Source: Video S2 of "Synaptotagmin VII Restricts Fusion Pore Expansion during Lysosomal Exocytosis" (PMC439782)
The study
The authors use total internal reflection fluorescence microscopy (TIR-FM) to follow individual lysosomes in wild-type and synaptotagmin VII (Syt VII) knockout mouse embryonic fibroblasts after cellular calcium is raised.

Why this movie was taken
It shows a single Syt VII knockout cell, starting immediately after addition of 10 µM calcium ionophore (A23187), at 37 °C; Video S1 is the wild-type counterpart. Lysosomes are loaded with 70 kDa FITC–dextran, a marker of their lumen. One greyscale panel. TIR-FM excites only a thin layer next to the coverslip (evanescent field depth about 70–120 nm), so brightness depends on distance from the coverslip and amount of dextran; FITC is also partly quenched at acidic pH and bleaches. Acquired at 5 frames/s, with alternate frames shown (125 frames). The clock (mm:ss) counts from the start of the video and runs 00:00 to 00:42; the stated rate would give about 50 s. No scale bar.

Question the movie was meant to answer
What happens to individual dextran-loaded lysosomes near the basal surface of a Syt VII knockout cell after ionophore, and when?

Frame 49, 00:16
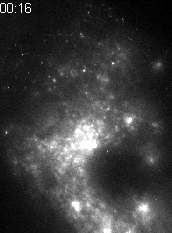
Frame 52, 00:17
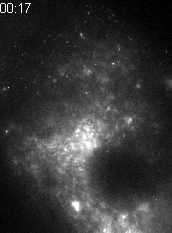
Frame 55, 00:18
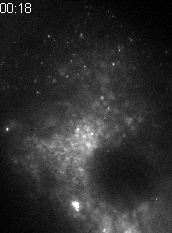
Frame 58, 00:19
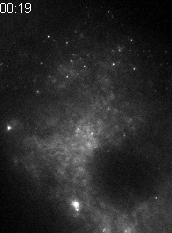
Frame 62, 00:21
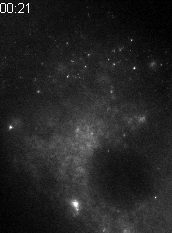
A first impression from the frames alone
Smooth post-burst haze excludes the probable nucleus: is dextran leaking into the cytosol?. Seen: after the flares, the granular perinuclear mass turns into an increasingly smooth haze. It fills the cell body, outlines a round dark disc, and fades over many seconds while the disc stays dark. Isolated release clouds clear within about a second. Established: 70 kDa dextran is too large to enter an intact nucleus readily, and dextran spreading in the gap beneath the cell should not respect the nucleus. Inference: some lysosomes may have become leaky (calcium or ionophore damage), putting dextran into the cytosol instead of outside. The notes considered unresolved lysosomes or trapped dextran, but not cytosolic leakage. Stray excitation of deeper, neutralised lysosomes would also give a nuclear shadow.

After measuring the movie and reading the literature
Dye haze around nucleus: leak not shown
In one cell given a calcium shock, dye-filled lysosomes beside a round dark area, probably the nucleus, light up and mostly fade within seconds, leaving a fainter smooth glow that is dimmer over that area; the movie cannot tell whether that glow is dye under the cell, dye in deeper organelles, or dye leaked into the cell.

The compartment that holds the haze cannot be tested from these files: there is no quencher, damage marker, nuclear stain or depth section. What follows concerns one knockout cell.

The haze is real, but it has two parts. From about frame 28, lysosomes beside the dark disc brighten in place as a front moving left to right. Relative granularity collapses during this rise, before the stated window, and afterwards falls in only one of three haze regions. Most of the signal then fades with a time constant near 4 clock-seconds and is almost absent over the disc. The disc held no lysosomes before the burst, so this shadow reflects where organelles were and does not reveal cytosolic dye.

Beneath lies a fainter, slower glow. It becomes nearly equal on all four sides of the disc, including the right side, which was almost dark beforehand. It is dimmer over the disc at every background setting tried, although the ratio ranges from 0.18 to 0.75; an earlier figure of one half was too precise. At the upper-left edge it rises while the centre falls. By contrast, 15 of 22 isolated clouds lost at least 65% of their halo in about 2 s; several did not.

Three compartments could hold this glow. Leaked cytosolic dextran would fill the cell and avoid the nucleus. Deep neutralised lysosomes seen by stray light would also give a nuclear shadow. Dextran under the cell would need a thinner gap beneath the nucleus; only 1 of 6 isolated clouds near the disc spread less toward it than to both sides, which goes against that version, though the test is weak. Against leakage as the main event, in-frame signal falls threefold between frames 45 and 78, faster than the reported 28.5 s bleaching half-time. Dilution upward could mimic this, and the bleaching and lift-off control failed because spot fading depended on which spots were selected.

The wild-type movie also builds a smooth footprint-limited haze, in 1 of 1 opened, but ends before any fade and its disc cannot be scored. Nothing links the haze to Syt VII.

All figures and tables of the paper were viewed. The paper explains release and dequenching lysosome by lysosome and mentions neither haze nor leakage. Calcium-linked lysosome leakage is reported in macrophages (PMC8863609, abstract); no ionophore-driven dextran leak on this time scale was found.

Verdict: observation partly confirmed; cytosolic leakage possible, at about one in four or five, and not shown. An impermeant external quencher would decide between dye inside and outside the cell.

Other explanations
(1) Cytosolic leakage as an appreciable part of the slow component, about 25-30%. For: footprint-limited, evens out, outlasts most clouds, avoids the disc, while isolated clouds mostly do not (5 of 6). Against: most haze is lost too fast for sealed cytosol unless it dilutes upward or out of frame; no damage marker; stray light gives the same picture. (2) Dextran trapped beneath the cell, about 30% of the slow component. For: release is seen. Against: needs a thinner gap under the nucleus, for which the 6-cloud test gives no support; that test is weak, since 3 of the 6 clouds did not clear and overlap other sources. (3) Deep neutralised lysosomes with stray excitation, about 40% of the slow component. For: gives a nuclear shadow directly. Against: does not itself predict spread to the organelle-free right side. (4) Bleaching, defocus or lift-off as cause of fading: the paper reports lift-off within 2 min. Ten late-selected spots held 0.59-0.82 over fr 61-125, but 12 spots selected at fr 55-60 fell to 0.04 and 12 selected at fr 67-78 to 0.10, so this control is selection-dependent and does not exclude common fading. (5) Saturation or duplicated frames: rejected.

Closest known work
Nearest opened: PMC439782, the source: same movie, ionophore-triggered dextran release and FITC dequenching; it does not treat the haze. Left as new: only the measured slow, evened-out, disc-dimmed component in one cell, compartment unknown. PMC439008 (opened, synopsis): nothing on haze. PMC11377567 (passages opened): ionomycin plus calcium as positive control for lysosomal exocytosis, LLOMe for lysosome damage; no TIR haze. PMC8863609 (abstract; text searched for dextran, ionomycin, A23187, no match): calcium-dependent lysosomal leakage via P2X7 and pannexin-1 in macrophages, the same idea with another trigger and cell. PMC8972055 (abstract; text searched for dextran, no match): low-level lysosomal leakage. PMC7224388, PMC3869752: search abstracts only. In 10 searches at most I found no report of dextran leaking to cytosol within seconds of ionophore; that is a limited search.

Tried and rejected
Rejected: duplicated frames and saturation; that the bulk haze is smooth; nuclear exclusion of the bulk haze as a test (disc empty of lysosomes beforehand). Withdrawn after rechecking: a fixed 'half as bright' disc value (background-dependent) and the hint from one cloud that gap dye avoids the disc (1 of 6 on recount). Inconclusive: bleaching control from spots (selection-dependent), local-contrast images for adhesion-like streaks, automatic cloud detection inside the crowded mass.

